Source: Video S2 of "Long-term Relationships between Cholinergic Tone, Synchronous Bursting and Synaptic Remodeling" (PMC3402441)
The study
The authors grow dissociated cortical neurons from newborn rats on multielectrode array dishes, image excitatory synapses for days by automated confocal microscopy while recording network activity, and test how changes in cholinergic tone relate to both.

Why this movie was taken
It shows how individual postsynaptic sites are followed over time, before and during carbachol (20 µM, a non-hydrolysable acetylcholine analog). Several dendrites of one neuron express PSD-95:EGFP (white; a postsynaptic scaffold protein, puncta mark postsynaptic sites). Blue open squares (13×13 pixels) mark 101 tracked puncta; puncta near saturation were ignored. Single panel, maximum projection of 10 sections 0.8 µm apart, one frame every 30 min, about 75 h, starting 71 h into the experiment. Carbachol is added about 27 h into the movie (cycle 196) and stays present; a label at top left shows it, with cycle number and time. Field about 95×70 µm, no scale bar. Black margins come from frame alignment; compression lowers image quality.

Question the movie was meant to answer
Can individual PSD-95:EGFP puncta be followed over days, and does their brightness change, or not, after carbachol?

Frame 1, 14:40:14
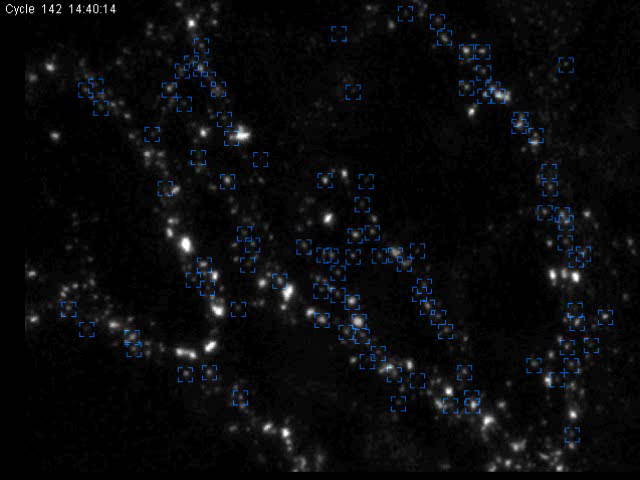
A cortical neuron in a network dish is holding its excitatory synapses along several dendrites, before any carbachol. PSD-95 is a scaffold that, with partner proteins, anchors glutamate receptors opposite the presynaptic terminal, so each PSD-95:EGFP punctum marks a probable postsynaptic site and its brightness roughly reports how much tagged scaffold is there. The puncta line up in rows that trace the dendrites while the shafts between them stay almost dark, meaning that most of the tagged scaffold is gathered at synapses.

Scaffold content varies widely between neighbouring sites, from barely detectable to intensely bright. The brightest sites are mostly untracked because near-saturated signals cannot report further growth, so the tracked set leans toward small and medium synapses. A few boxes hold almost no signal, perhaps very small sites.

In other work, PSD-95 molecules exchange at synapses over minutes to hours, and synapse size drifts even without a stimulus. Cultures like this typically fire in synchronous bursts and lack the basal forebrain axons that supply acetylcholine to cortex. Carbachol, acting through muscarinic and nicotinic receptors, will impose lasting cholinergic tone. The coming 27 h of baseline will show how much these synapses change on their own; one frame cannot.

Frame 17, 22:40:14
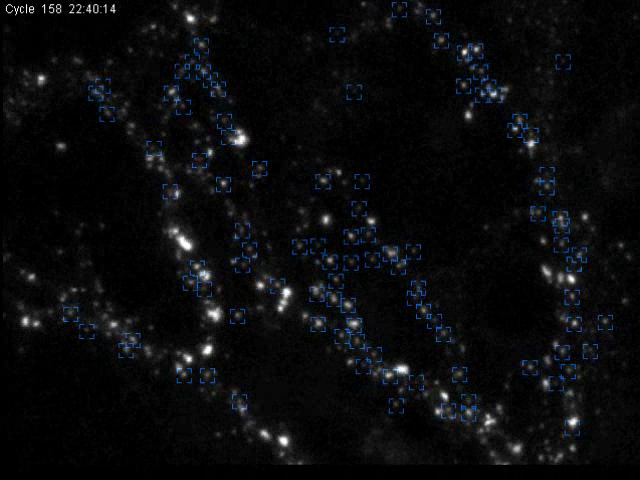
In the absence of any drug, the neuron keeps nearly all of its synapses over these eight hours but keeps redistributing scaffold within and between them. The rows of PSD-95:EGFP puncta still trace the same dendrites, and most tracked sites can be matched to their earlier positions as the dendrites shift slightly.

The clearest remodelling is at large, mostly untracked sites. At the bend of the lower-left dendrite, a bright bar of scaffold holds for the first hours, then separates into two dimmer puncta. Near the centre, a compact bright cluster resolves into a short chain of beads. Upstream of the bend, a round bright site becomes elongated toward its neighbour. Smaller sites drift in both directions: one tracked punctum near the centre gains signal while a brighter one further along appears to lose some.

Scaffold exchange, spine movement and local activity probably all contribute. Closely packed synapses changing relative position could also look like splitting or merging in projection. Without a uniform trend, this is the spontaneous background against which carbachol must be judged.

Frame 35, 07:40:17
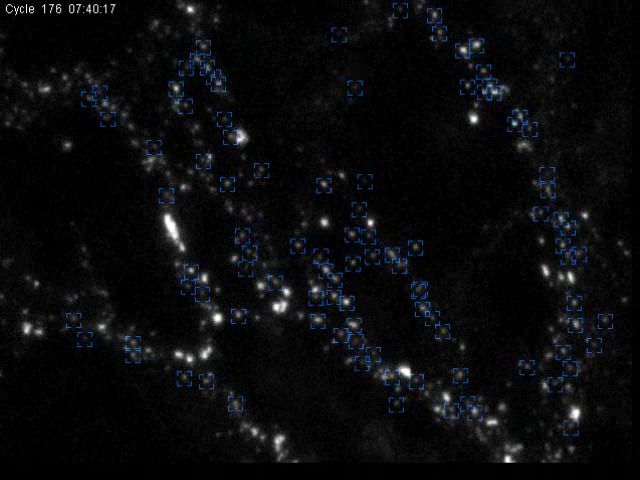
Still without drug, the neuron keeps the same dendritic rows of synapses while shifting scaffold among neighbouring sites, so the baseline remains restless but balanced. On the left dendrite, a bright PSD-95:EGFP site with fainter beads beside it draws into a bar within about two hours, separates into a compact body and a small satellite by about four hours, then stretches again from about 06:10. By the end it is a slender body roughly 4 µm long with the satellite at its tip, nearly 6 µm in all. That is far longer than a typical postsynaptic density, so it is probably several crowded synapses in line, though an extrasynaptic scaffold aggregate is possible.

Near the centre, the beaded chain changes more gradually: its lower beads gather into a bright cluster as the upper one dims. An isolated site beside the upper-right dendrite brightens, while the large site at the lower-left bend loses its dominance late on and joins a more even row.

Such opposing changes favour local scaffold exchange and synapse movement over a cell-wide shift in PSD-95 supply. Most tracked smaller puncta remain recognisable, and their average signal changes by only a few per cent.

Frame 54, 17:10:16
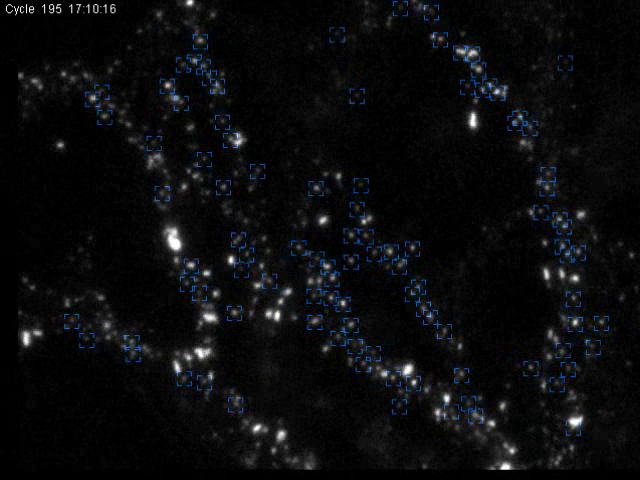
In its last drug-free hours, the neuron still keeps its dendritic rows of synapses while remodelling individual sites, and tracked PSD-95:EGFP sites show little common change. Their mean signal is about 4% higher than nine hours earlier and under 10% higher than at the start, with sites moving both ways. The long body on the left dendrite rounds up within about two hours, strings out into a body and beads by 13:00–13:40, then draws into a shorter, thicker body over roughly the last three hours. This fits crowded sites shifting together and apart, or an aggregate compacting; projection cannot separate these.

Just below, a round bright site widens across its dendrite early on, and the row at the bend becomes more crowded. The central cluster loosens into two small neighbouring sites, while the isolated site beside the upper-right dendrite elongates within the first two hours, perhaps through spine movement or tilt.

Scaffold exchange and spine motility could produce these local, dissimilar changes with almost no net growth. After about 26.5 h, most tracked puncta remain identifiable, so carbachol, due at the next cycle, must be judged against this turnover and slow drift: a shared trend would be more telling than any single punctum.

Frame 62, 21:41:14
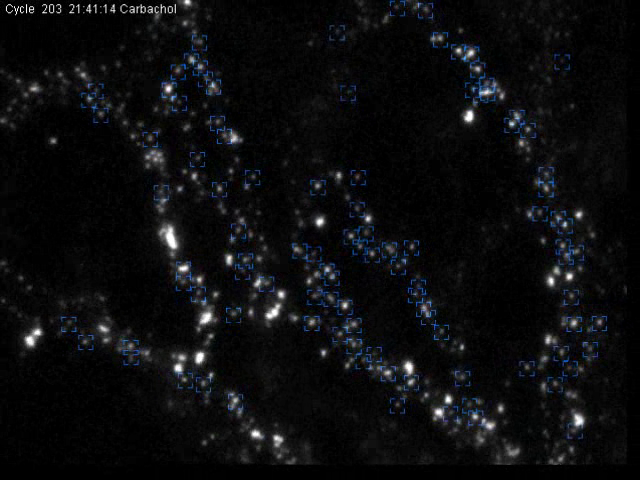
About three and a half hours into carbachol, the neuron's synapses have begun to gain PSD-95 scaffold together. The mean signal of the tracked sites is about 15% above its last drug-free level, and sites that gained more than a fifth outnumber those that lost as much by about eight to one. During baseline the average rose by only about 0.3% per hour; now it rises by about 4%, with the change visible within one to two hours of the drug. The background between dendrites stays dark and puncta keep their sharpness, so a focus change is unlikely. In similar cultures, carbachol strongly reduces network synchrony (PMC4237737), so altered firing is a plausible driver; nothing here records it.

Local remodelling goes on. At the lower-left bend, the crowded row gathers into fewer compact sites, mostly within the first hour of drug. The thick body on the left dendrite narrows into a slender rod, while the transverse bar below it turns oblique over the last two hours. The isolated site beside the upper-right dendrite becomes rounder again. Drug-free sites rearranged in much the same way; the shared gain is what is new, though without an untreated field its cause remains an inference.

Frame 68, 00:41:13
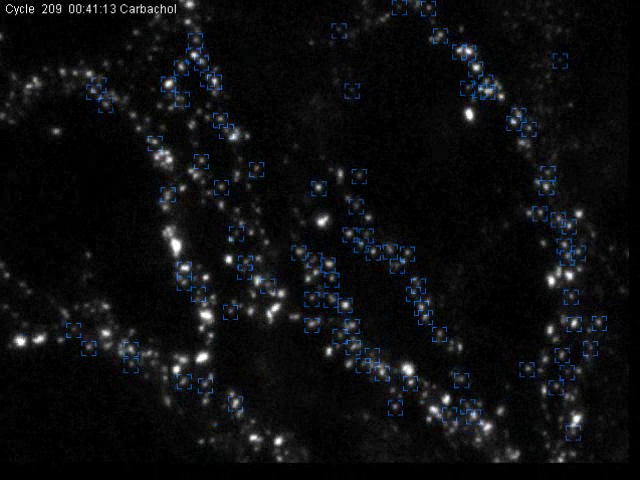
Six and a half hours into carbachol, the neuron's synapses are still gaining scaffold: the tracked PSD-95:EGFP sites average about 27% above their last drug-free level, up from 15% three hours ago, and almost none fell appreciably in this interval. Many small, formerly faint puncta along the lower-left dendrite also become distinct. In other cortical cultures, most PSD-95:EGFP exchanges at synapses with a time constant of several hours (PMC3409177), so a rise over hours fits a shifted balance between scaffold capture and loss, or a larger supply of tagged protein.

Crowded large sites keep rearranging on top of this. On the far-left dendrite, two adjoining bright sites shuffle for about two hours, nearly fusing midway, then separate within the last hour to roughly 3 µm apart. Both stay bright, which favours moving synapses over one scaffold dividing. The slender rod on the left dendrite shortens late into a compact body with dimmer puncta above it, supporting the idea of several crowded sites. The oblique bar below becomes rounder, and the central cluster changes arrangement repeatedly.

These movements resemble those before the drug and need no net scaffold change; the widespread brightening does.

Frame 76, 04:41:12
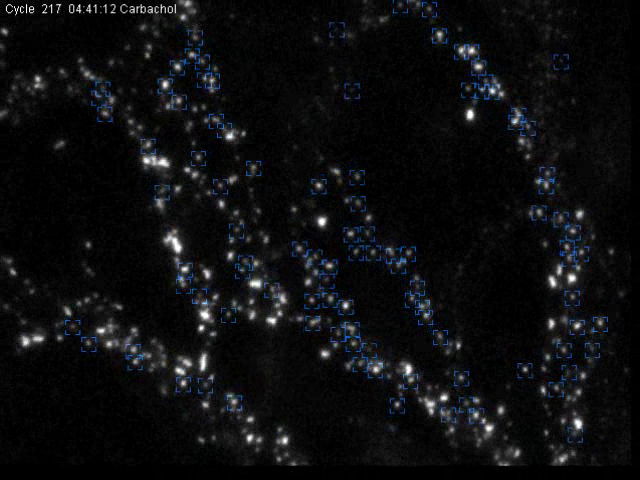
About ten and a half hours into carbachol, the neuron's shared scaffold gain is slowing: tracked PSD-95:EGFP sites average about 30% above their last drug-free level, only a few per cent more than four hours ago. Untracked small puncta along the lower-left dendrite still brighten, so that total signal there is now more than half again its drug-free level. Most of these were faintly present before, which favours growth of existing sites over a burst of new ones.

Crowded sites keep changing arrangement. Left of centre, an oblique cluster opens within about 1.5 hours into a ring of puncta around a dark space roughly 5 µm wide. The ring later becomes less regular, with a bright site at its lower edge. Synapses displaced around a local dendritic swelling or an unlabelled neighbouring process could produce this; neither can be seen directly.

Higher on the left dendrite, a loose group gradually lines up into a short transverse bar, while the site at the bend turns to lie along its dendrite. The far-left pair, which had separated, closes into an almost continuous band by the end, supporting reversible movement of distinct synapses. Spine motility probably contributes; nothing singles out carbachol as the cause of these movements.

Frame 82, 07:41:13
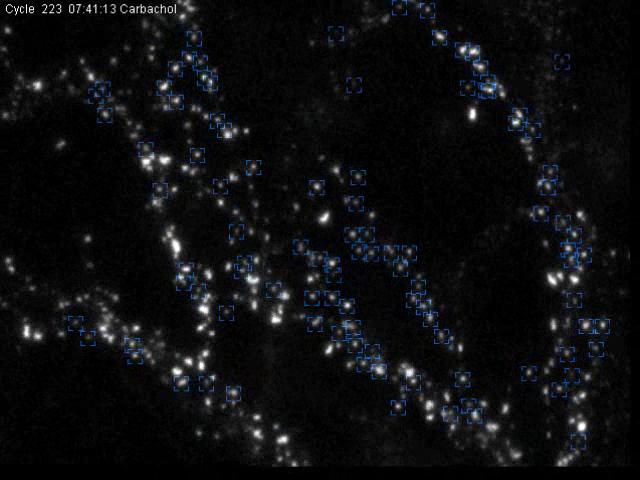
About thirteen and a half hours into carbachol, the neuron largely holds the scaffold its synapses gained earlier: tracked PSD-95:EGFP sites average about a third above their last drug-free level, with only a few per cent added in these three hours. Scaffold content is therefore near a new, higher balance rather than still climbing fast. In similar cultures, network synchrony suppressed by 20 µM carbachol returned over 10–15 h (PMC4237737), so firing may also be changing about now; the movie does not record it.

Several crowded sites spread apart. The transverse bar on the left dendrite opens into two bright groups over the first two hours. The far-left pair separates again after its near-continuous phase, and the rod at the bend resolves late into two puncta. Each looks like distinct synapses moving relative to one another, though scaffold redistribution within a site could contribute. The ring left of centre rearranges into two short rows of puncta, so if a swelling or neighbouring process displaced those synapses, its effect was temporary.

On the upper-right dendrite, closely spaced tracked puncta overlap heavily in their boxes, as some have done since the start, so their brightness cannot be cleanly separated. The average gain does not depend on such pairs.

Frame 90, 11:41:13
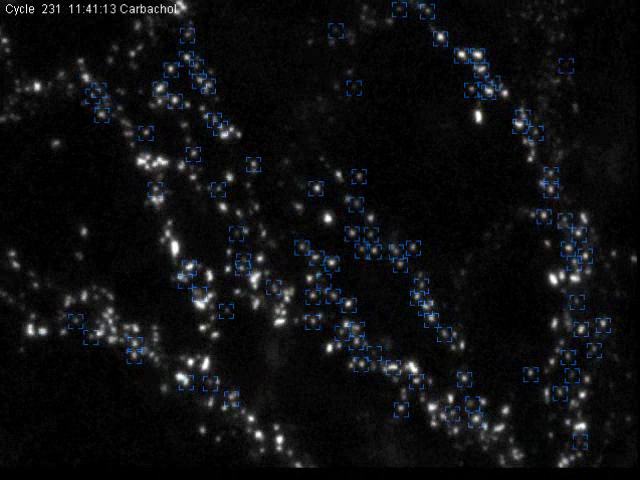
About seventeen and a half hours into carbachol, the neuron maintains its enlarged scaffold content: tracked PSD-95:EGFP sites average about 35% above their last drug-free level, almost unchanged over these four hours. Gains of more than a fifth are seen at about six sites in ten and comparable losses at one in ten, so the shift is broad but not uniform. Along the lower-left dendrite, total signal is now nearly twice its drug-free level.

Large crowded sites continue to regroup. On the left dendrite, the two groups that had spread apart rejoin within about two hours as a short transverse row, so their separation was reversible. Lower on that dendrite, loosely stacked sites gather gradually into a compact cluster beside a tracked punctum. At the bend, the two puncta that had just separated rejoin within about an hour into an oblique rod, which lasts roughly two hours before shortening, while a neighbour elongates late. Spine movement and scaffold rearrangement could both contribute.

Close approaches also limit single-site measurement: above the transverse row, one tracked position shifts about 2 µm midway, which could be a moving synapse or tracking passing to a neighbour.

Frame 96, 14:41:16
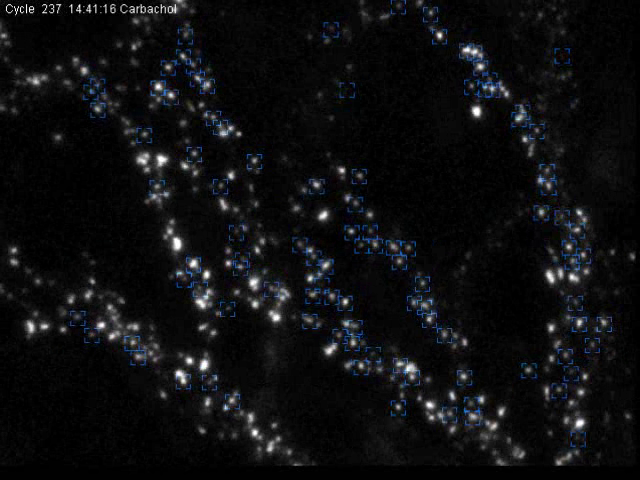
About twenty and a half hours into carbachol, the neuron still holds its dendritic rows of synapses at a raised scaffold level: tracked PSD-95:EGFP sites average nearly 40% above their last drug-free level, about 2% more than three hours ago. Most individual sites change little in brightness over this interval.

Crowded sites move in opposite directions. Left of centre, a small stack of beads draws together over roughly the first two hours into one compact bright site, which then persists. That could be synapses packing closely, or scaffold gathering into fewer sites; projection cannot separate these. On the left dendrite, the transverse row instead opens progressively into two bright groups. It had spread and rejoined before, so this repeated cycle fits lasting synapses shifting relative to one another better than one scaffold dividing and fusing.

On the upper-right dendrite, two tracked puncta close from about 2 µm apart to nearly touching early on and stay close, so their signals partly mix. Spine motility or local dendrite movement probably contributes. Nearly a day of cholinergic exposure has not visibly stopped these movements or given them a common direction, whereas scaffold content has shifted upward and stayed there.

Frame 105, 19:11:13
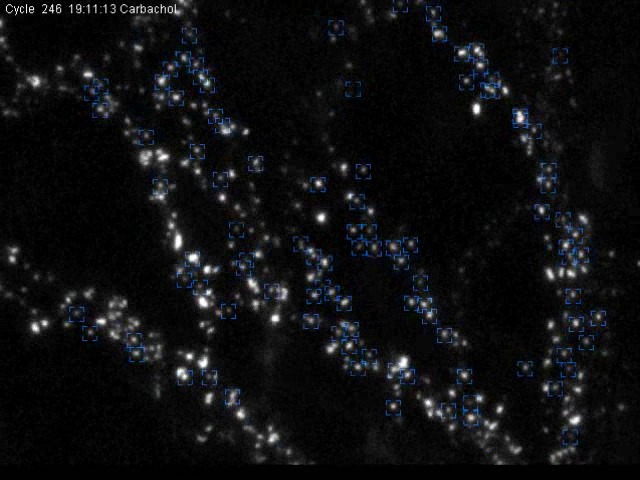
About 25 h into carbachol, the neuron keeps its dendritic rows of synapses, and the scaffold gain persists: tracked PSD-95:EGFP sites average about 40% above their last drug-free level, with about 2% added in the last four and a half hours. The exposure has now lasted almost as long as the baseline, over which the average drifted up by less than 10%, so the drug period differs clearly in size as well as in timing. An untreated field would still be needed to prove the cause.

Local movements again differ. On the upper-right dendrite, two tracked puncta whose boxes already overlapped press together over about three hours into a short bright rod, in which two lobes remain just visible. Their boxes now share signal, so this brightening need not mean scaffold was added there. Higher on the same dendrite, another close pair separates to about 2 µm.

On the lower-left dendrite, small sites arrange over roughly 2.5 hours into a loose ring around a dark centre. They may sit on spines around a thickened or obstructed stretch, but independent spine movement could look the same. The left dendrite's two bright groups briefly approach, then remain distinct, again suggesting separate synapses.

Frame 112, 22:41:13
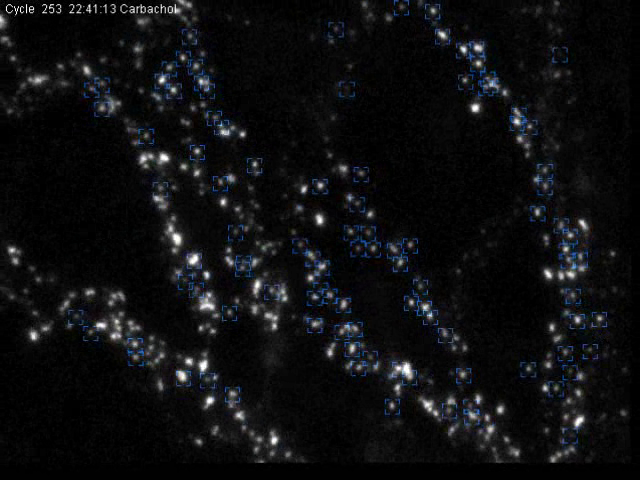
About 28.5 h into carbachol, the neuron keeps its dendritic rows of synapses, and its scaffold content edges higher: tracked PSD-95:EGFP sites average about 45% above their last drug-free level, some 4% more than at 19:11. Drug exposure now slightly outlasts the baseline, and most of the gain dates from its first seven hours.

Left of centre, the compact bright site opens over roughly the last two hours into several dimmer puncta, which join a loose cluster around a tracked punctum. Its reopening favours closely packed synapses, though scaffold dispersing from one site remains possible. On the left dendrite, a bright site similarly spreads into a wider group, mostly in the last hour. The close pair on the upper-right dendrite draws partly apart again by the end, fitting overlap rather than scaffold gain there.

Beside a tracked punctum near the centre, an untracked site that was barely detectable becomes clear within about two hours and persists. It could be a growing or newly formed synapse, or one moving in from nearby; PSD-95 alone cannot show whether it has a presynaptic partner. Growth of faint existing sites would fit the general gain.

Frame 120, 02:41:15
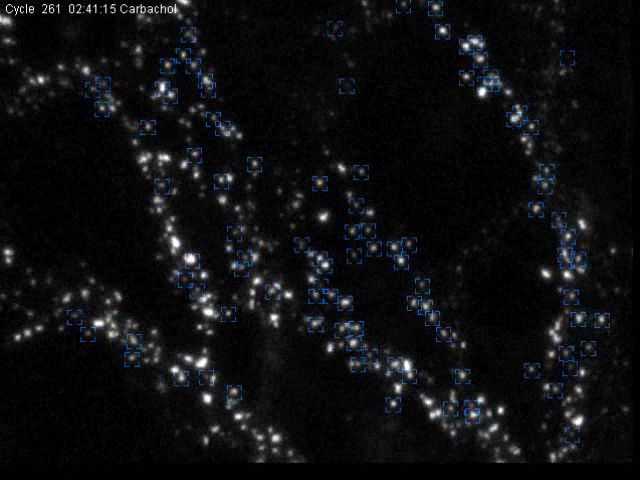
About 32.5 h into carbachol, the neuron keeps its dendritic rows of synapses and holds its raised scaffold content: tracked PSD-95:EGFP sites average about 47% above their last drug-free level, essentially unchanged over four hours. Individual sites still move and change shape.

The isolated site beside the upper-right dendrite shifts about 2–3 µm along it, largely in the first half hour, and joins the crowded group there. It stays bright, so a displaced spine is more likely than one synapse being lost and another formed. Lower on the right, a short transverse row of puncta breaks up over about 1.5 hours, leaving a prominent outer site and one inner one, while puncta further down draw into a bright, shifting string.

On the lower-left dendrite, a bright tracked punctum loses about a quarter of its signal between roughly 2.5 and 3.5 hours, while signal becomes clearer just outside its box. Part of that site, perhaps one of several crowded synapses, may have moved out of the box, so this need not mean scaffold loss. On the far left, the brighter of two close sites splits within the last half hour, leaving a line of three beads, consistent with packed synapses spreading apart.

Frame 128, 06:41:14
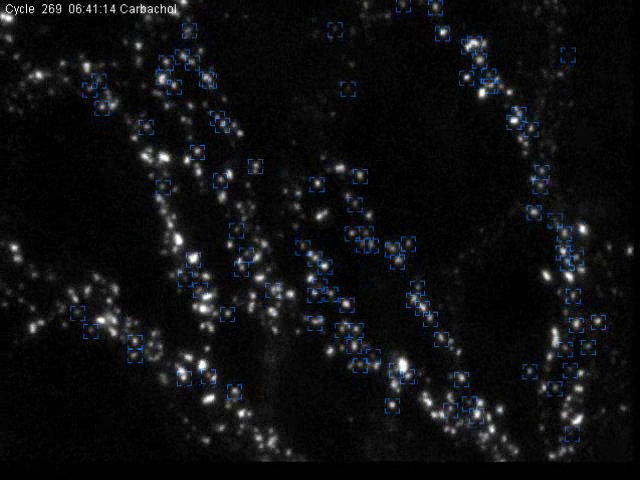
About 36.5 h into carbachol, the neuron keeps its dendritic rows of synapses, and the earlier scaffold gain has levelled off: tracked PSD-95:EGFP sites average about 44% above their last drug-free level, with small losses slightly outnumbering gains over these four hours. What continues is local rearrangement.

On the lower-left dendrite, small puncta that were loosely scattered form a ring roughly 2–3 µm across over about two to three hours, and it persists. A looser ring stood on the same stretch near 25 h of drug, so something there may repeatedly displace the synapses, such as a swelling of the shaft or an unlabelled neighbouring process; scaffold at the rim of one structure is also possible.

Left of centre, a compact site elongates over the first two to three hours, then loosens into dimmer puncta, as expected if several synapses were packed there. Lower on the right, beads instead draw into a slender rod within about two to three hours. Spine motility could produce both.

Near the centre, one faint tracked position shifts about 2 µm quickly and ends beside a neighbour. Tracking may have passed to another punctum, so this should not be counted as synaptic growth.

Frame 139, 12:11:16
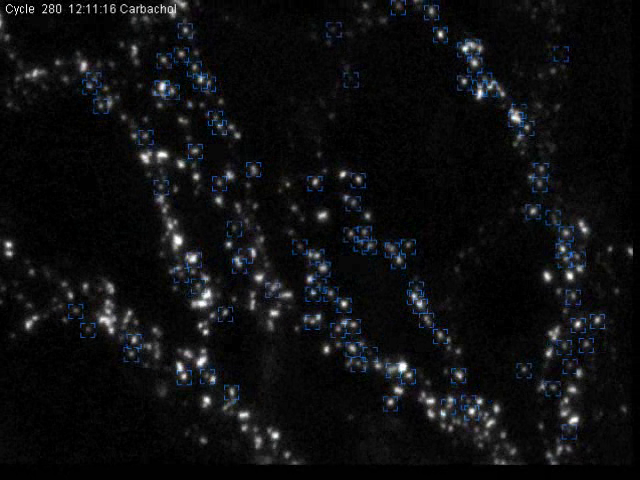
About 42 h into carbachol, the neuron keeps its dendritic rows of synapses at a stable, raised scaffold content: tracked PSD-95:EGFP sites average about 46% above their last drug-free level, little changed in five and a half hours. Most visible change is again local, with several compact arrangements coming apart.

On the lower-left dendrite, the small ring loosens into separate puncta within about two hours and does not re-form. Separable puncta favour several synapses over scaffold lining one stable structure. Lower on the right, the slender rod gives way to loose beads by the end. The bright site beside the upper-right dendrite stretches into a narrow oblique rod with a dimmer punctum at its tip. Crowded synapses moving apart could explain these, though scaffold stretching or splitting within a site is possible.

Left of centre, one tracked punctum dims slightly and gradually, while nearby sites remain bright. It may be losing scaffold, or one of several synapses may be moving out of its box. Either way, it runs against the average, a reminder that a general gain still leaves individual sites free to shrink.

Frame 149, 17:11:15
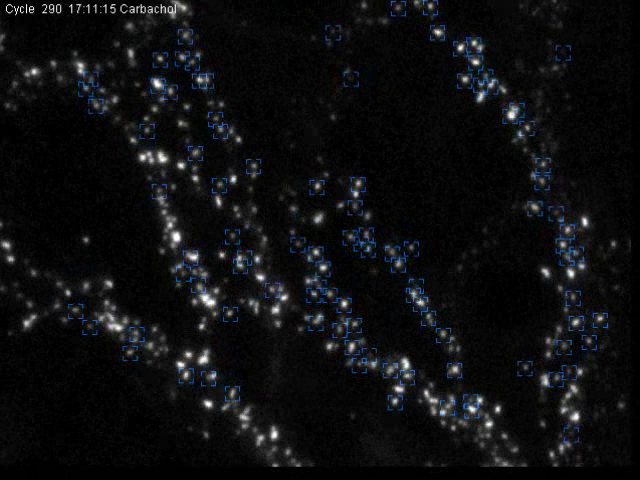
About 47 h into carbachol, the neuron keeps its dendritic rows of synapses and still holds the scaffold it gained early in the exposure: tracked PSD-95:EGFP sites average nearly 50% above their last drug-free level, with about two thirds up by more than a fifth and about a tenth down by as much. Little was added in these five hours. Local movements, by contrast, keep reversing.

Near the centre, an untracked site closes on a tracked punctum from about 2 µm away to nearly touching within roughly 2.5 hours, and stays there. Both remain detectable, so a moving spine is more likely than one synapse being lost. Its signal may now enter the tracked box and mimic growth.

On the left dendrite, stacked transverse sites pack into a compact cluster that ends as an oblique row. The oblique rod beside the upper-right dendrite rounds up within about two hours and leaves its dim companion separate, then lengthens again in the last frame, fitting reversible tilt or crowding. The tracked punctum left of centre that had begun to dim continues to do so, losing roughly a third of its signal in all, so its change outlasts brief fluctuation.

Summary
Excitatory synapses on this cortical neuron hold PSD-95 scaffold as a pool whose molecules and positions keep changing, so a site can last for days while its content and neighbourhood vary. Through about 26.5 h without drug (14:40 to 17:10 the next day), crowded sites joined, split and shifted within hours, while the average signal of tracked PSD-95:EGFP puncta rose by less than 10%. Carbachol then acted for about 47 h. Average scaffold content began to climb within one to two hours, reached about 27% above its last drug-free level by 00:41 (6.5 h of drug), then slowed, ending nearly 50% higher. Local rearrangement went on as before: a far-left pair separated and closed over 6–13 h of drug, and left-dendrite groups spread and rejoined at 13–17 h.

The timing suits scaffold exchange, since most PSD-95:EGFP turns over at synapses with a time constant of hours (PMC3409177). In similar cultures, carbachol suppresses network synchrony, which returns over 10–15 h (PMC4237737). Synapse growth and changed firing may therefore be linked, but this movie records no activity.

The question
The movie answers this largely. Most puncta can be followed for days: compare cycles 142, 203, 231, 253 and 290, especially along the upper-right dendrite. Crowding makes some identities doubtful, as with boxes that overlap from the start and jumps of about 2 µm elsewhere.

Individual brightness changes in both directions before and after carbachol. After it, gains dominate: about two thirds of tracked sites end more than a fifth brighter and about a tenth as much dimmer, whereas baseline changes were nearly balanced. The average rose about 4% per hour in the first seven hours of drug against 0.3% per hour before. Sites well separated from other tracked sites rose as much, puncta kept their sharpness, and the dark background hardly changed, so overlap and focus are poor explanations. Small sites gained proportionally most, partly because bright ones saturate. The onset fits a carbachol effect, but an untreated field, more neurons and endogenous PSD-95 are needed to exclude an unrelated rise in tagged protein.

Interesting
First, the gain was uneven. Along the lower-left dendrite, total signal nearly doubled by 17.5 h of drug as faint puncta became distinct, while a few initially dominant sites, such as the bright body on the left dendrite, became smaller or beaded. Most of the newly obvious puncta seem to be existing sites that grew, with moderate confidence. A presynaptic marker would separate growth from new synapses.

Second, puncta formed loose rings around dark spaces: left of centre after about 10 h of drug, and twice on the same stretch of the lower-left dendrite, near 25 h and 36 h. A swelling or neighbouring process may have displaced the synapses, though chance arrangement is possible. My confidence is low to moderate. A cytosolic or membrane fill, plus labels for axons and glia, would show what occupies the space.

Third, a faint beaded line crosses the gap toward the right dendrite. It is already traceable during baseline and becomes more clearly beaded under carbachol, so it is probably an existing thin branch whose synapses gained scaffold. Confidence is low; a membrane label would test it.

